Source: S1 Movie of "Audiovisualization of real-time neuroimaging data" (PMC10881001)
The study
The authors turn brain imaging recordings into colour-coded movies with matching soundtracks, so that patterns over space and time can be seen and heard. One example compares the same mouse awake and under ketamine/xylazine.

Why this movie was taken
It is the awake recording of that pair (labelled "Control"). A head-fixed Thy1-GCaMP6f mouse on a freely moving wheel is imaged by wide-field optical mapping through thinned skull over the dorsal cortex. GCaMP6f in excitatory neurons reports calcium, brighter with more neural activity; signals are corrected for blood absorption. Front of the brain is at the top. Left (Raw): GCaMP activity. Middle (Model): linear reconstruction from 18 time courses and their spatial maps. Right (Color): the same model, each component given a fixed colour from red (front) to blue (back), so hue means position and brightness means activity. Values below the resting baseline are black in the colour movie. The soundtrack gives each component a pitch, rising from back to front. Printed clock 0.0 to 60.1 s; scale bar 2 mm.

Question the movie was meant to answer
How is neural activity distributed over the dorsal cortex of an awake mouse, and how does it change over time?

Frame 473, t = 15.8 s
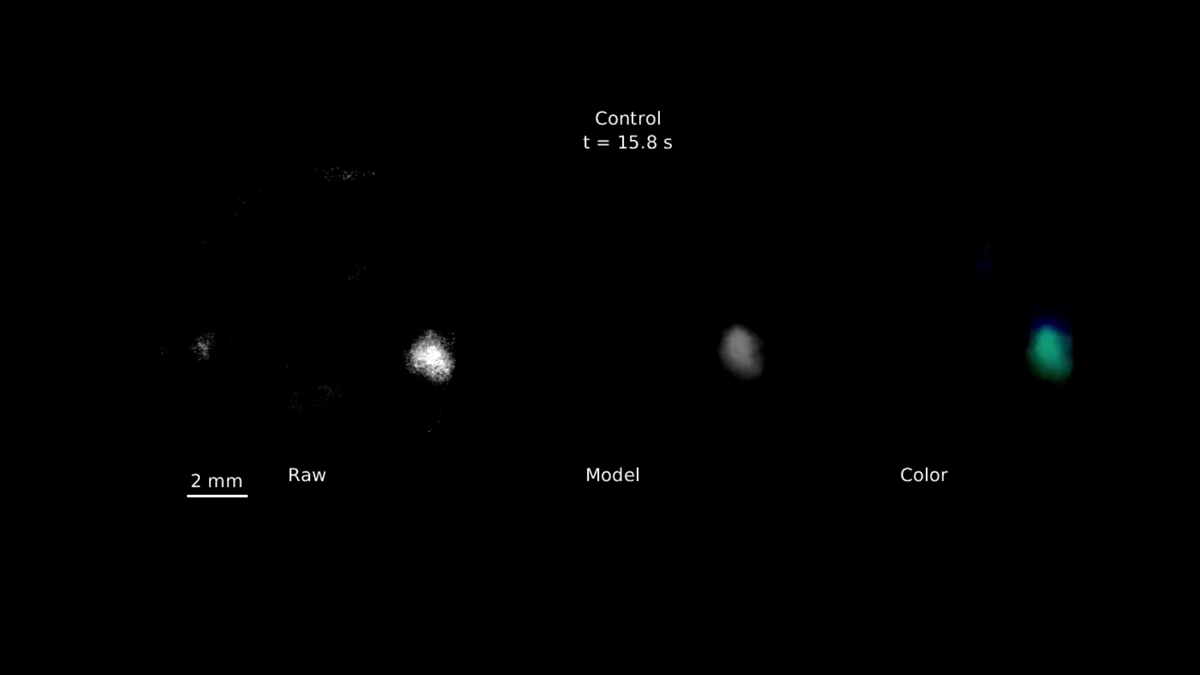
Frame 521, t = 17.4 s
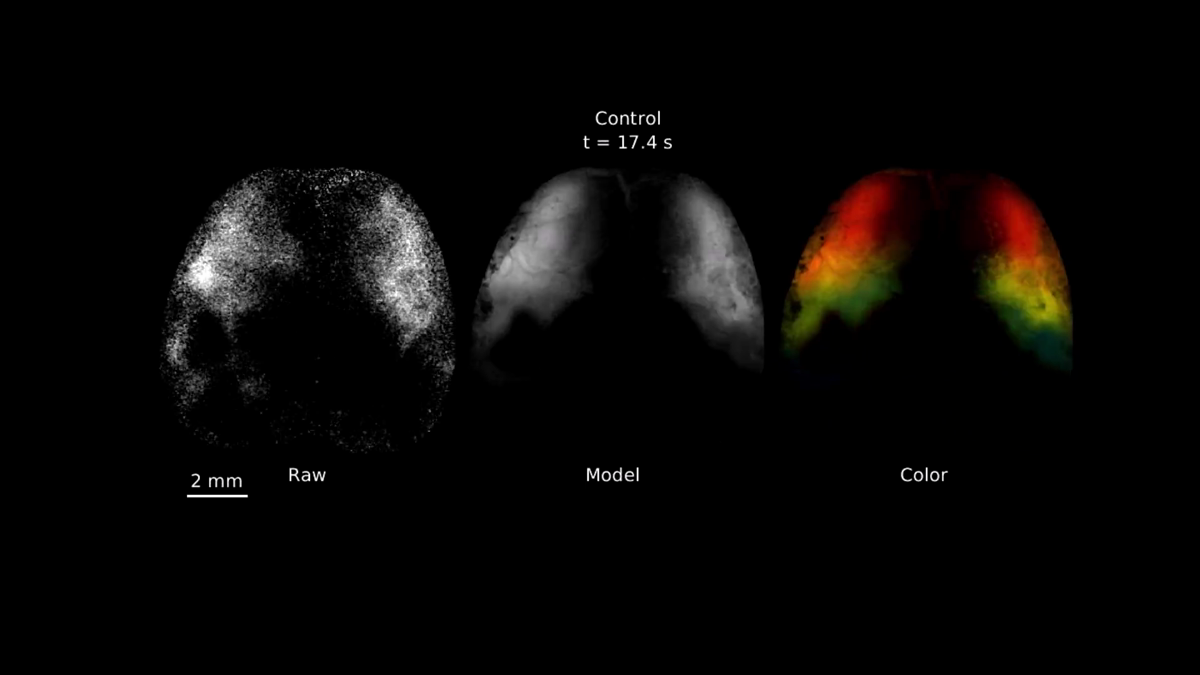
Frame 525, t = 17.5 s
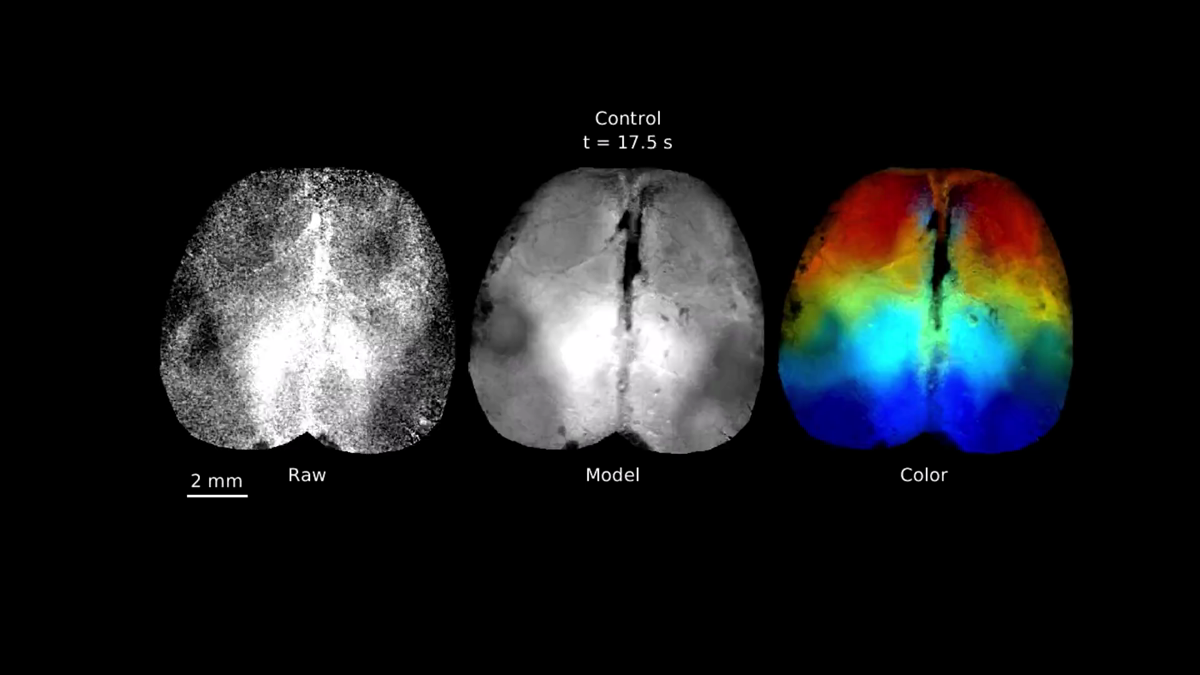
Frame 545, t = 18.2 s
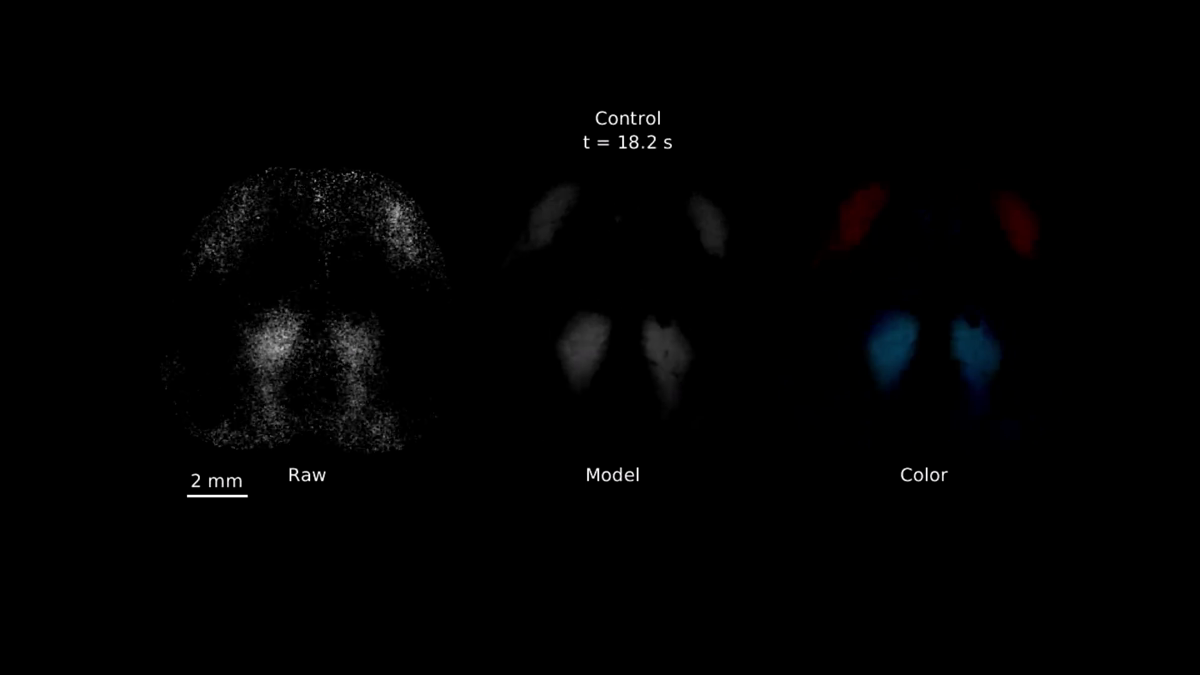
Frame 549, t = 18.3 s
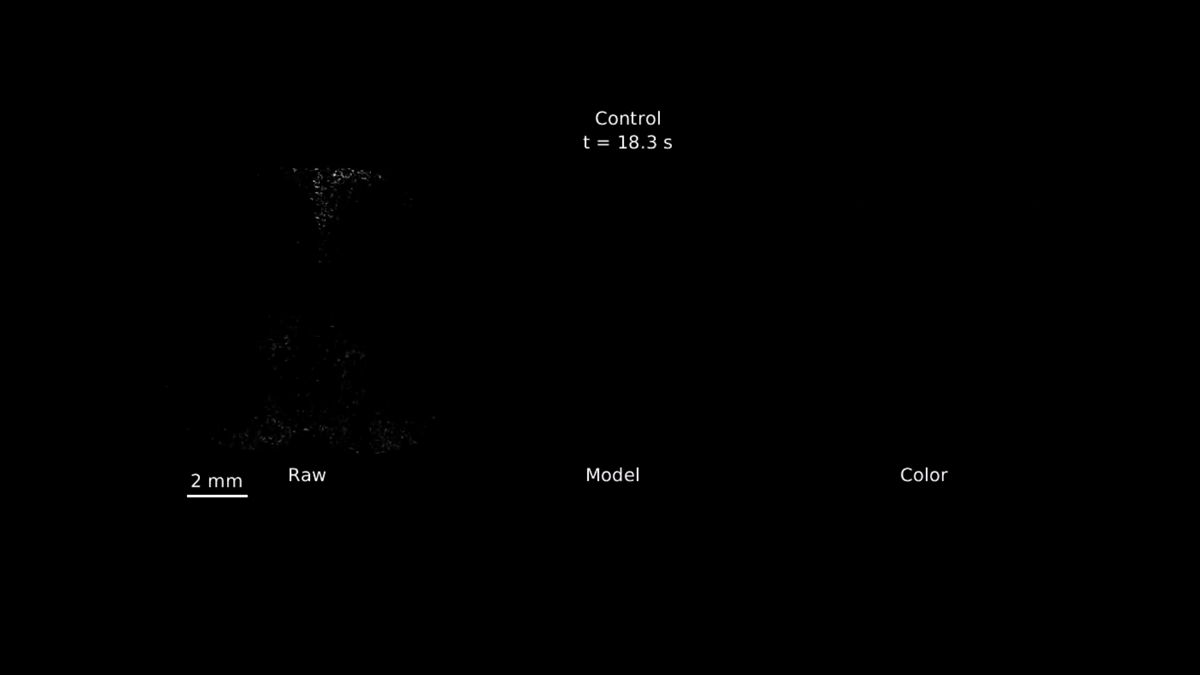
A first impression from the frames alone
A barrel-cortex burst site turns into a dark hole about 0.4 s later, while cortex around it activates. Seen: at 17.1 s this site is among the most active cortex. At 17.4 s a dim patch lies there, partly ringed by active cortex. At 17.5 s a roundish dim patch stands at nearly the same place while almost all other cortex rises, and the model shows it too. At 7.4-7.6 s the opposite burst site was likewise darker than its neighbours. Inference: the barrel silence during large posterior activations may partly be depression left by the preceding burst (local inhibition, adaptation or depleted thalamocortical synapses), rather than suppression tied to running. By the notes, barrel cortex on both sides falls by 17.6 s, so depression cannot be the whole account unless both sites had burst recently, which they had at 17.0-17.1 s. The site that burst at 7.1 s was active again at 8.0 s, so any such effect is short.

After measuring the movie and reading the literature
The dark hole lies beside the burst site
A dark spot does appear in the presumed whisker cortex of an awake mouse as the rest of the cortex lights up, but in this one event it sits 0.7-1.0 mm beside the place that had just burst and was already dark during the burst, and over the minute such spots followed a burst at the same place no more often than chance (35 of 93, or 38%, against 39%).

Three tests the claim needs cannot be run here: the depth of the dip below baseline (the display is clipped), comparison with reflectance or uncorrected fluorescence, and any link to behaviour. What follows rests on one mouse and one minute.

The first reader saw a whisker-cortex site burst at 17.1 s and a dark hole 'at nearly the same place' 0.4 s later while most other cortex brightened, and suggested depression left by the burst. The hole exists in the raw signal at 17.33 and 17.47 s, with a patch in the model at 17.47 s. In this one event it is not the burst site. The burst peaks 0.7-1.0 mm lateral to the hole; while the burst core reads 244 the hole reads 4, and it was near zero before. At 17.47 s the core is still a local peak and the hole is the valley between it and the rising posterior-medial activation. Depression from a burst cannot explain cortex that took no part in it.

By 17.6-17.7 s both barrel fields go dark, burst and non-burst parts alike. All four barrel sites measured fell this way in 9 of 13 posterior activations, including all 5 strong ones, but not in 4 weak ones. A hemisphere went dark in 15 of 20 cases with a recent burst and 4 of 6 without: a prior burst is not required, though numbers are small and lean slightly towards it.

Is post-burst depression a rule? A burst at the exact site preceded 38% of 93 holes, against 39% at ring-matched times; strong depression inserted into a synthetic movie gave 72% against 27%. Strict silence with an active ring followed 5 of 117 bursts, against 9.4 expected. Bursts beside the hole were not enriched. Within posterior onsets there was no consistent negative relation.

Against this reading: the 7.1 s site really does stay near zero until 7.9 s while its ring and mirror are active, holes at 24.4 s follow strong activity, and pooled sites correlate weakly negatively (rho -0.16). A weak or occasional depression could be missed.

The paper does not discuss this; Fig 2C, inferred to cover 0-12.5 s, shows lateral traces dipping together after the 10 s posterior peak. Barrel-cortex hyperpolarisation with arousal is known from voltage imaging (PMC5883328). That arousal drives the fall here is inference. The finding as written rests on a misplaced overlap, and its mechanism is not supported.

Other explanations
1. Depression at the burst site (the reader's). For: 7.1 s site, 24.4 s holes, pooled rho -0.16, hemisphere counts 15/20 v 4/6. Against: wrong place at 17.4 s; hole-triggered test null, 38% v 39% of 93, with working control; post-burst silence with active ring in 5 of 117 v 9.4 expected; sites after bursts brighter than matched controls at all lags to 1.33 s (+41 at 0.27 s, +29 at 0.40 s), though calcium decay and repeated bursts bias those two forward tests against depression. About 7% as a general rule.

2. Suppression of flanking cortex. For: the patch borders the burst at 17.07-17.33 s. Against: neighbour-only bursts preceded 9.7% of holes v 9.2% of controls, event-wise +0.03 +/- 0.05; patch already dark at 16.67 s. About 10%.

3. Display clipping: sharpens patches, hides depth; cannot move the patch or make 30 v 115 at 17.47 s. Contributing.

4. Blood-absorption correction error: would be expected on the burst site and later (established knowledge); no uncorrected data. Under 5% for this patch; not excluded for the 7.1 s site.

5. Vessel or dead spot: excluded (reaches 255). Duplicated frames: none among those kept.

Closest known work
Nearest: PMC5883328 (Shimaoka 2018, passages opened). Wide-field voltage imaging in awake mice: running and pupil-linked arousal hyperpolarise barrel cortex and LM only, a strongly negative band through both in the example session, while V1 and auditory cortex depolarise first. Same: barrel field falls while other cortex rises. Differs: voltage, averages, no spontaneous bursts. Left as new after it: nothing established; only the untested post-burst idea.

PMC10592480 (same laboratory, passages opened): wide-field mapping, awake mice; locomotion raises limb areas and transiently visual cortex and suppresses resting frontal fluctuations. Passages read do not report burst-site holes.

PMC8490437 (passages opened): two whisker deflections 10 ms apart in anaesthetised mice interact sub-linearly with a suppressive wave. Similar idea; different timescale, stimulus and state.

PMC8113387 (cross-whisker adaptation) and PMC3389675 (surround suppression review): not opened, abstracts in the search only; adaptation and surround suppression in barrel cortex are established topics.

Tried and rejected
Forward burst-triggered test, 117 bursts: sites brighter afterwards; biased by calcium decay, so secondary. Hole detector first gave no output; rerun at half resolution, with event clustering and positive control. Flank suppression: null. Prior burst v level at posterior onsets: within-event null, pooled rho -0.16. Hemisphere counts and strict post-burst silence: 15/20 v 4/6, and 5 v 9.4 of 117. Could not be run: unclipped signal, reflectance, uncorrected fluorescence, behaviour.

